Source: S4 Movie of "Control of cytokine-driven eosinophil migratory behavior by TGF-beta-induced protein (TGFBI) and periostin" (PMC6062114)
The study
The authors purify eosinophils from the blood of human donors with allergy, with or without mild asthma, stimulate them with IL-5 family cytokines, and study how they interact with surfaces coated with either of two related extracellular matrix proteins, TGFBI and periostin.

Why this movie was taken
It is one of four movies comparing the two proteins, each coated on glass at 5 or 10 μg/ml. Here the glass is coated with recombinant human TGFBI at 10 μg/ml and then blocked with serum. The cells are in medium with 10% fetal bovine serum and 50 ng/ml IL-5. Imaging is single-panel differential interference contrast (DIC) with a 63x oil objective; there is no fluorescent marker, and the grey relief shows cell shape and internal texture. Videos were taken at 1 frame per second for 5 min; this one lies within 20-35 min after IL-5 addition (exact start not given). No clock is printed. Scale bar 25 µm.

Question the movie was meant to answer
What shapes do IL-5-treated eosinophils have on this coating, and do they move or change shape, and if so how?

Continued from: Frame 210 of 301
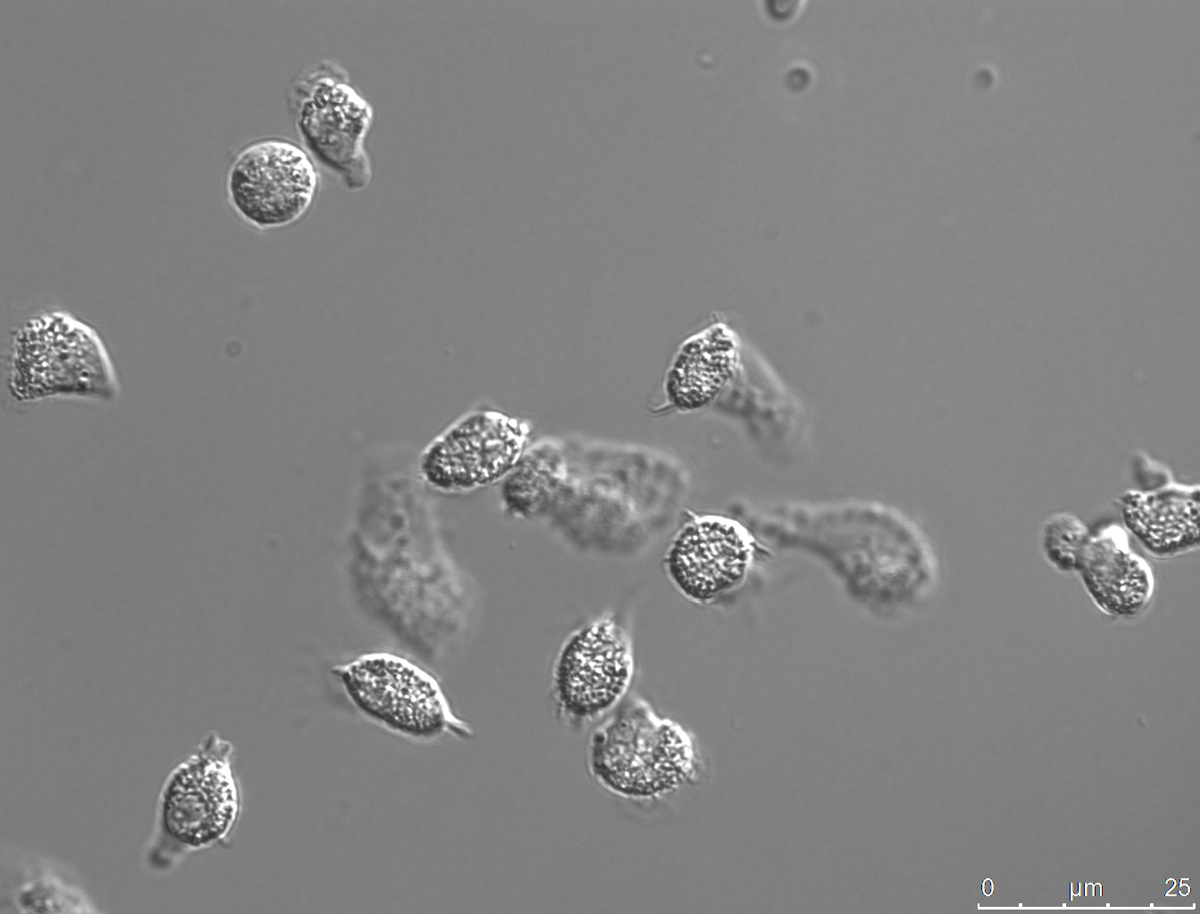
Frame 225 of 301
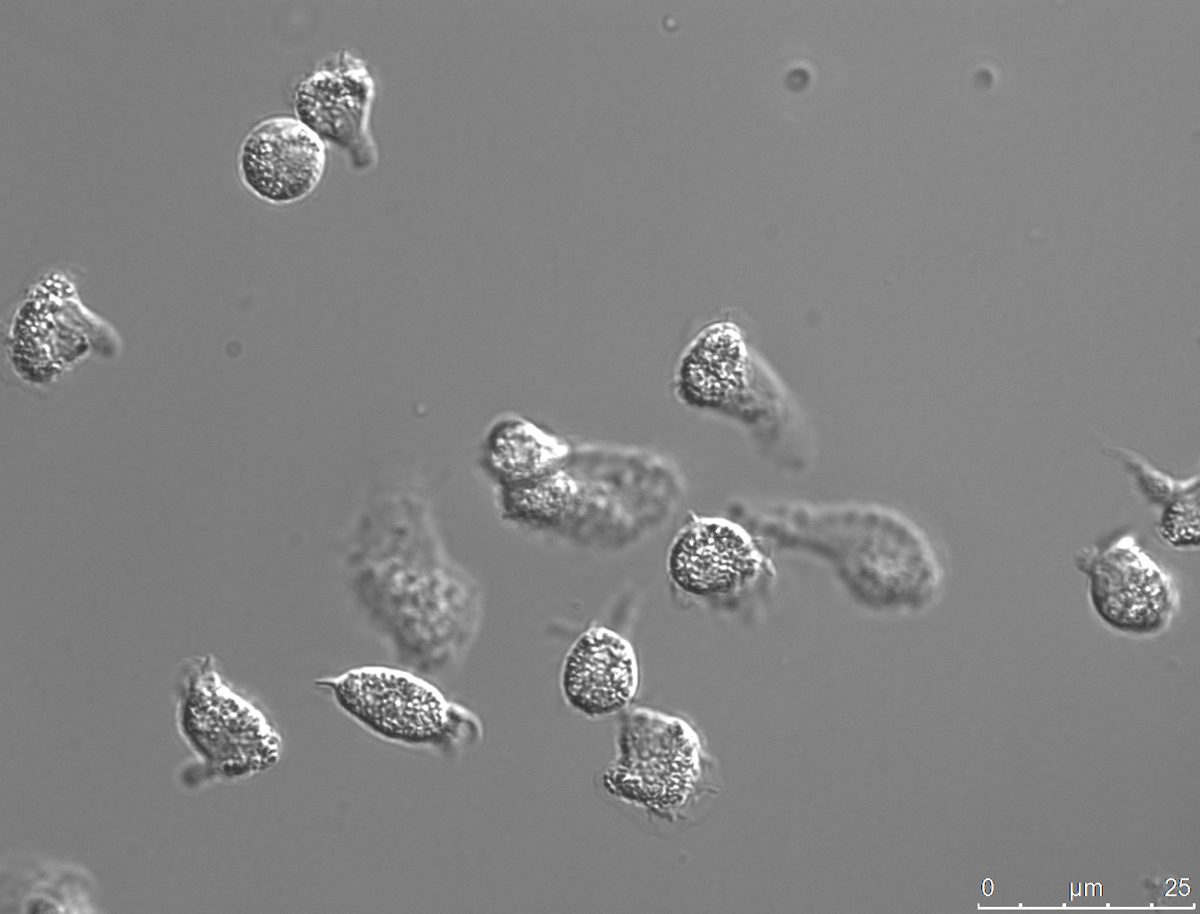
Several eosinophils now carry squeezing through into travel, and rear contraction is the common step. The far-right rod absorbs its last knob within about 7 s, becoming a tufted pear with only about 2 µm of body advance, so the pinch was relocation of contents, not shedding. The cell below the spindle advances about 9 µm (roughly 36 µm/min), its small tail knob keeping pace, while granules bulge into a ragged corner at its side, perhaps a competing front. The far-left cell narrows its broad rear to a clear stalk as both ends move about 5 µm.

The cell touching the upper flat cell spreads its granules, bulges a clear lobe, then shifts about 5 µm onto that neighbour, possibly climbing it. In the lower pair, the lower cell broadens a veil at its base with little travel. The spindle's spike curls into a hook without propelling it.

The sphere moves about 3 µm behind the departing crawler, in contact with it; that disfavours pushing and leaves towing or drift.

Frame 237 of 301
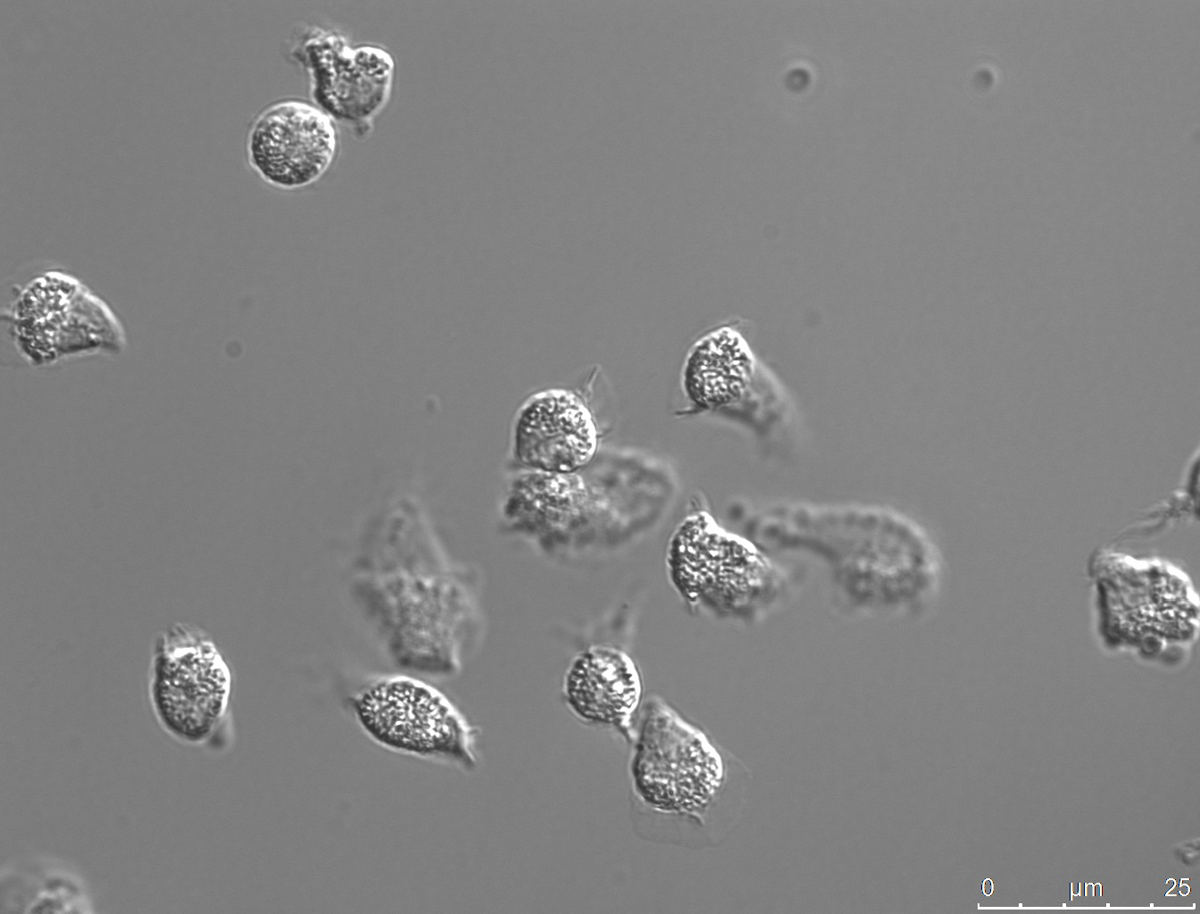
Competing protrusions are being withdrawn in some eosinophils while others start new ones. The cell left of the lower-left spindle absorbs its granule-filled side corner within about 6-8 s and becomes a tufted oval, its body shifting about 6 µm (roughly 30 µm/min) with its tail knob trailing. This supports the competing-front reading. The sphere's neighbour does the reverse: it pulls in its clear tail by about 4 µm while its front splits into a ragged tuft and a lobe. The sphere shifts about 2 µm, still touching, so towing or drift remains open.

The cell at the upper flat cell stretches sideways, swings its spike round and rounds up at that neighbour's edge, so its shift there looks like pivoting rather than sustained climbing. The spindle shortens both spikes with little travel.

In the lower pair, the lower cell widens its veil and packs granules behind it, leaving a clear taper. The far-right pear becomes angular and buds small rounded bulges, possibly pressure-driven blebs. The cell above it leaves the field drawing its stalk into long, thin branched strands, probably retraction fibres still held by the coating. The left flat cell crowds granules toward one end in place, so spread cells can polarise too.

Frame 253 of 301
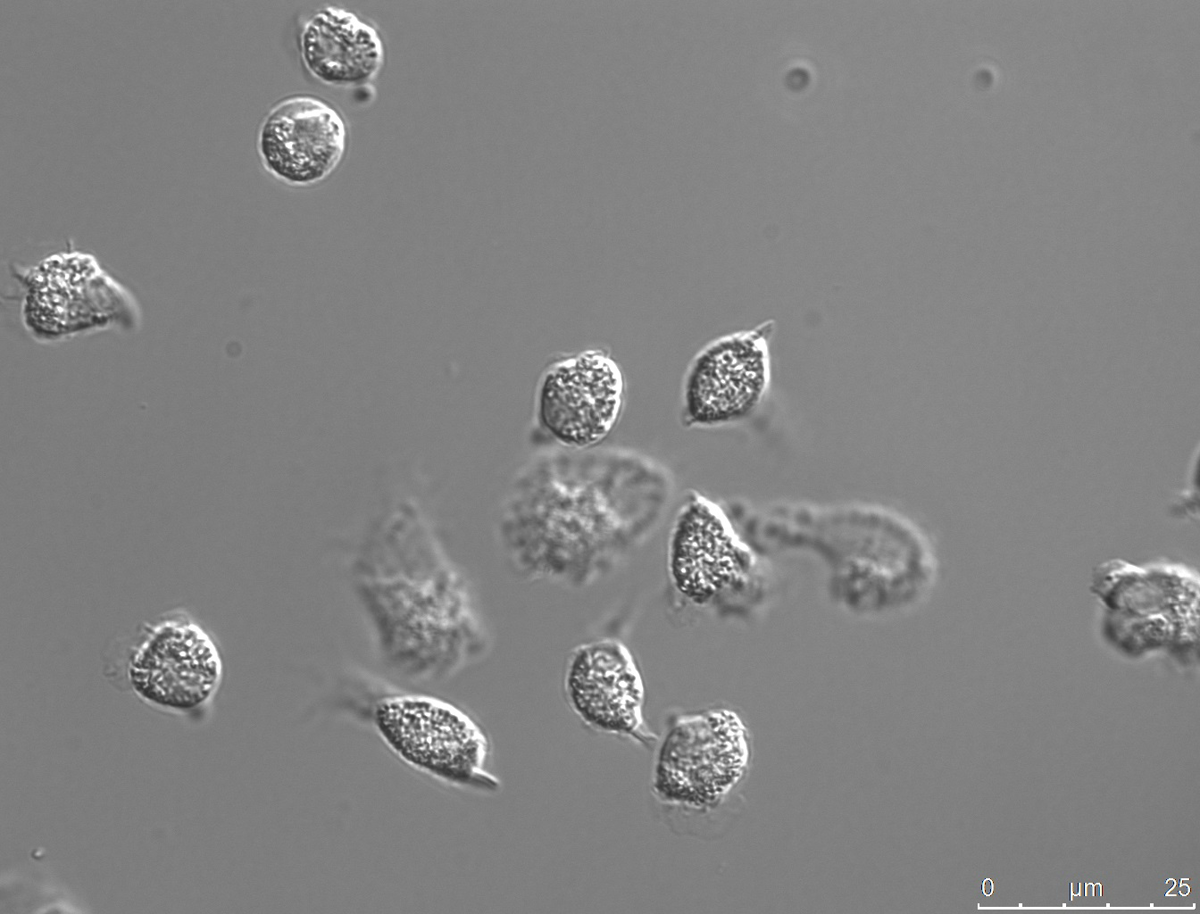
Eosinophils are settling split shapes by pumping their contents to one side and pulling in the rest. In the sphere's neighbour, granules pour through a waist into the tufted side over about 8-10 s, and the former body shrinks to a trailing knob. The cell centre moves about 4 µm, probably by contraction driving cytoplasm into the winning front. A gap now separates it from the sphere, which shifts only about 1 µm, so any towing has ended but drift is not excluded.

The lower-left spindle reduces a forked tip to one spike and moves about 3 µm toward it, finally gaining some direction. Above the cluster, the right-hand cell thins its low, clear tail to a faint trace and becomes two-pointed with little travel, so its foothold shrinks but probably persists.

The rounded cell swaps its spike for a transient veil and moves about 4 µm off the upper flat cell, so that contact was reversible. In the lower pair, the lower cell absorbs its taper and rounds up. The crawler at far lower left also rounds, slowing to about 11 µm/min. The far-right cell's small bulges disappear, compatible with blebs.

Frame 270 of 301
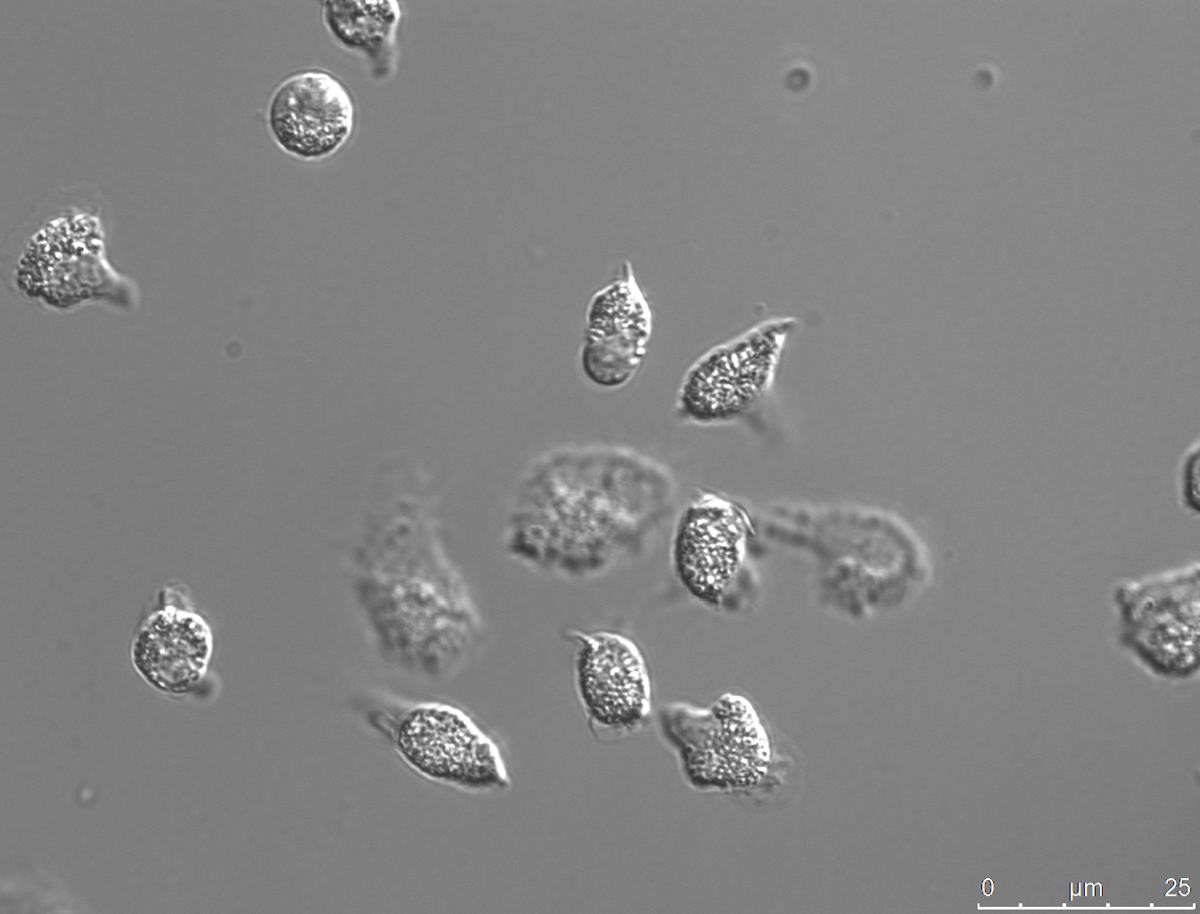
Polarisation leads straight to travel in the rounded eosinophil that left the upper flat cell. It first raises a spike, then a thin veil, and moves slowly for about 8 s. It then elongates and accelerates, packing granules forward while a clear, probably nuclear lobe trails. Its front gains about 10 µm and its rear about 7 µm in 17 s (body roughly 25-30 µm/min), consistent with actin-driven advance and following contraction.

The far-left cell replaces front spikes with a veil and stretches: its body gains about 4 µm, its tail only 2 µm. In the lower pair, the upper cell withdraws its basal spike and grows a hooked one opposite. The lower cell shifts its veil sideways and sorts its contents into granular and clear lobes with little travel. The right-hand cell above the cluster briefly extends a tail, then shortens it as its opposite point lengthens.

The sphere moves about 3 µm without visible contact with the departing crawler, weakening towing and favouring drift. Its granules meanwhile draw back from one side, leaving a clear zone that leads as it moves, the reverse of the crawlers. The spread cells mostly stay in place.

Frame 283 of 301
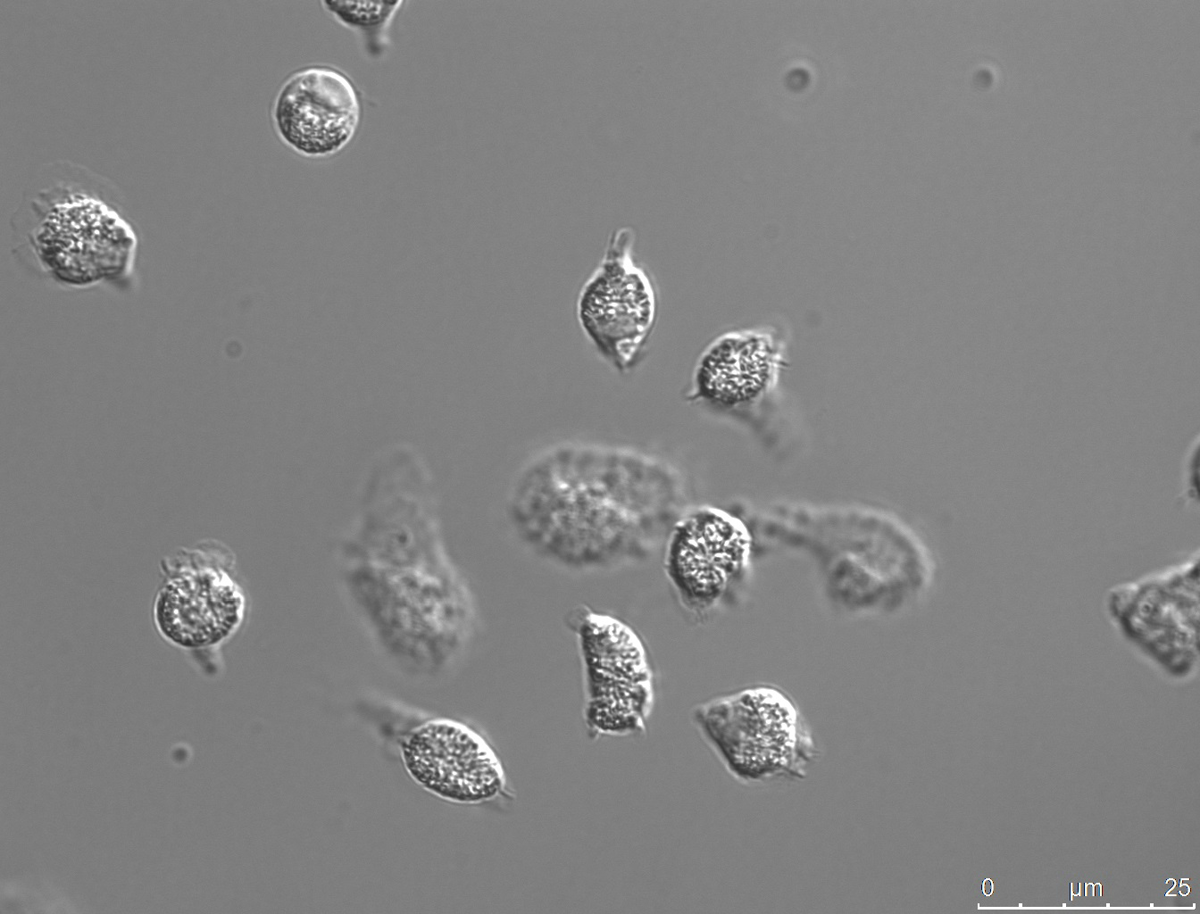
Frilled fronts are carrying eosinophils forward, while several pointed or lobed shapes collapse into compact ones. The crawler at far lower left, recently slowed and rounded, broadens its small tuft into a wide ruffle and advances about 5-6 µm in 13 s (roughly 25 µm/min). Its tail knob follows by only about 2-3 µm, so rear release probably lags actin assembly. In the lower pair, the lower cell merges its two lobes and shifts about 4 µm toward its ruffled, granule-rich side, so contents sorting did precede travel. The upper cell straightens its hook and absorbs it into a blunt end, lengthening about 2-3 µm with its base fixed.

The fast crawler above the cluster slows to about 13 µm/min as its clear rear swings aside and shrinks to a point, probably by contraction. Its right-hand neighbour withdraws its long point, and the far-left cell draws in its tail behind a wide veil.

The left flat cell opens a clear lobe opposite its granules, again polarising in place. The sphere shifts only about 1 µm and stays round, but its contents are now plainly divided: granules fill one half and a smooth clear area, perhaps the nucleus, the other. It has either sorted internally without making a front or turned to show a different side.

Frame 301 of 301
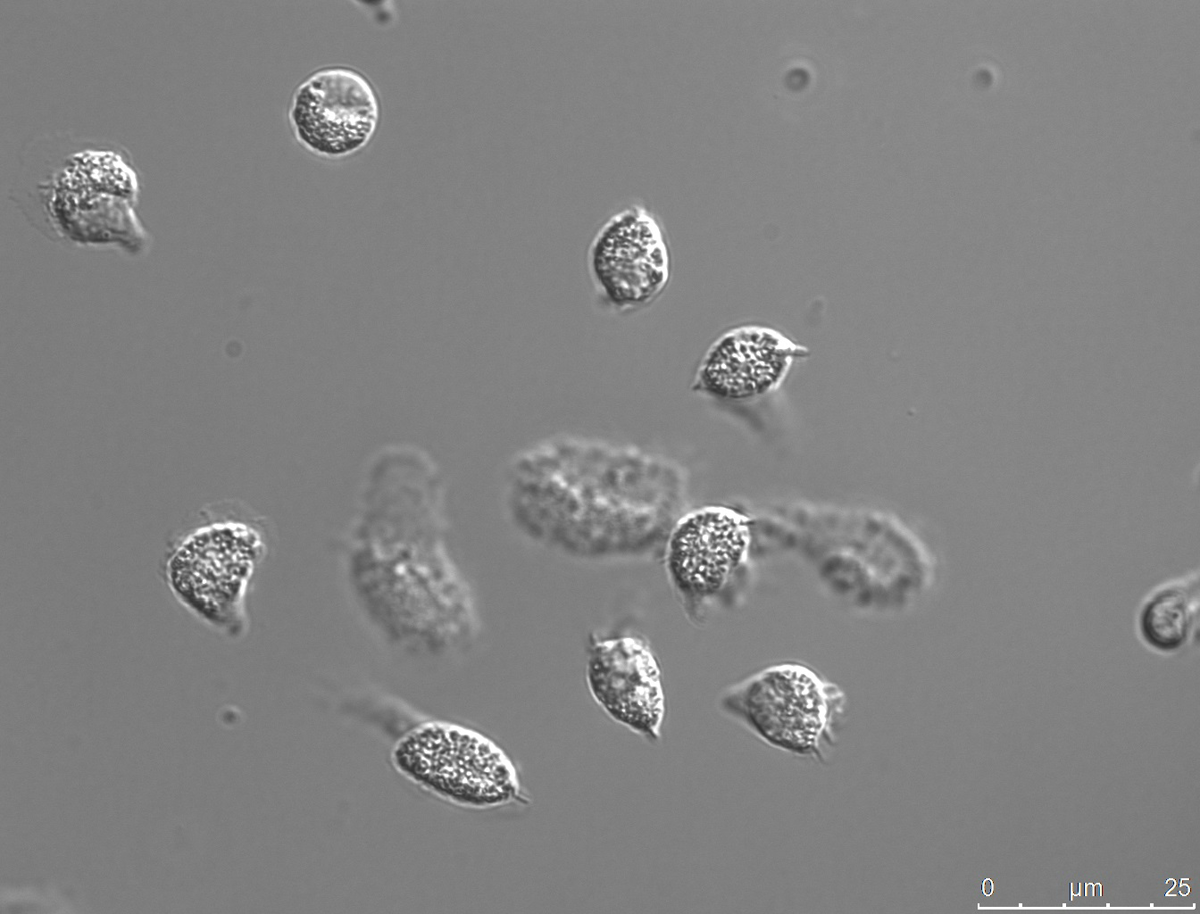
The eosinophils end the movie still turning polarity over, with rear retraction often completing moves that protrusion began. The fast crawler above the cluster holds out a long spike for several seconds, then absorbs it as its rear comes in about 7 µm, against 3 µm at the front, so contraction probably drives the body up to the spike. The far-left cell again sorts granules forward, leaving a clear, probably nuclear lobe above its tail, and moves about 5 µm. The lower-left crawler's tail, which had lagged, now keeps pace (about 4-5 µm) as its ruffle spreads into a thin veil.

In the lower pair, the upper cell empties its lower lobe through a waist within about 10 s, then grows a spike there; the lower cell advances about 4 µm behind spiky protrusions. The spread cells stay put. The sphere shifts 2 µm, round and without any protrusion, its granules still held to one half opposite a smooth, lobed area.

Overall, on this coating and with IL-5, most compact cells crawl in short, redirected bouts and the flattest ones mainly reshape; this movie alone cannot show how much TGFBI itself contributes.

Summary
IL-5-treated eosinophils repeatedly break symmetry, move and reset within seconds. A veil, ruffle or spike forms, probably by actin assembly. Granules then crowd toward it while a clear region, probably containing the nucleus, trails, and the rear is drawn in, probably by myosin contraction. The order varies, and polarity does not guarantee travel.

By 21 s (frame 22), cells were crawling at about 20-25 µm/min, with bursts up to roughly 40 µm/min near 60 s. The far-left cell kept a broad, granule-rich front and ended about 53 µm from its start, a net 10-11 µm/min. Others erased and rebuilt their axes (about 105-135 s), pumped contents through waists (about 195-250 s), or stalled between opposed spikes. The lower-left spindle stayed within a few micrometres of its start until about 170 s, then crept about 14 µm.

Three of the flattest cells, probably the most strongly attached, stayed nearly in place for 5 min while changing outline and shifting granules. Two other cells that began spread became compact (by about 35 s and 100 s), so spreading is reversible, and several compact cells kept a blurred tail or base, probably their foothold on the glass. One sphere moved without forming a front.

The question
The movie answers the descriptive question clearly. The eosinophils are round, teardrop-shaped, spindle-shaped, spiky, elongated with a granular front and clear rear, or flat and spread (frames 1, 73, 152, 225, 301). Most compact cells both crawl and reshape: they protrude, move granules forward and retract the rear (frames 22, 92, 106, 270), often redirecting or stalling (frames 61, 122, 135). The flattest cells mainly reshape in place (frames 1-301).

It answers the mechanism only partly. Actin, myosin and integrins are inferred. The companion movies on TGFBI at 5 μg/ml and periostin at 10 μg/ml show the same main shapes, round, compact with a tail, and spread, so these are not peculiar to this coating. With no uncoated or IL-5-free condition, the contributions of TGFBI and IL-5 cannot be separated.

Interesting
1. Front type and persistence. The far-left cell, usually with one broad veiled front, travels far, while the spindle with opposed spikes stalls for most of the movie. Branched-actin fronts may sustain direction, and paired spikes may compete. Confidence is low to moderate, from few cells. Test: track many cells with a live actin probe, with and without Arp2/3 or formin inhibitors.

2. Contents moved before the body. Granules pass through waists into the new front (frames 92, 210, 253), so contraction may move cytoplasm before adhesions release. A trailing nucleus would match the nucleopod, a uropod next to the nucleus, described after IL-5 (PMC5466952). The sorting is clear; its cause and the nuclear identity of the clear lobe are uncertain. Test: live nuclear and granule dyes, with myosin inhibition.

3. A travelling sphere. It ends nearly 30 µm from its start, changing direction, while spread cells stay put. Spheres in two companion movies moved about 39 and 50 µm, the first without touching another cell, so contact with a crawler is not required and weak attachment with drift is likely. Its granules leave a clear patch on one side around 90-180 s and again from about 250 s, usually leading, the reverse of the crawlers; rotation or internal sorting without a front could explain this. Confidence in the cause is low. Test: flow-tracer beads, interference reflection imaging of contact, and nuclear and viability dyes.

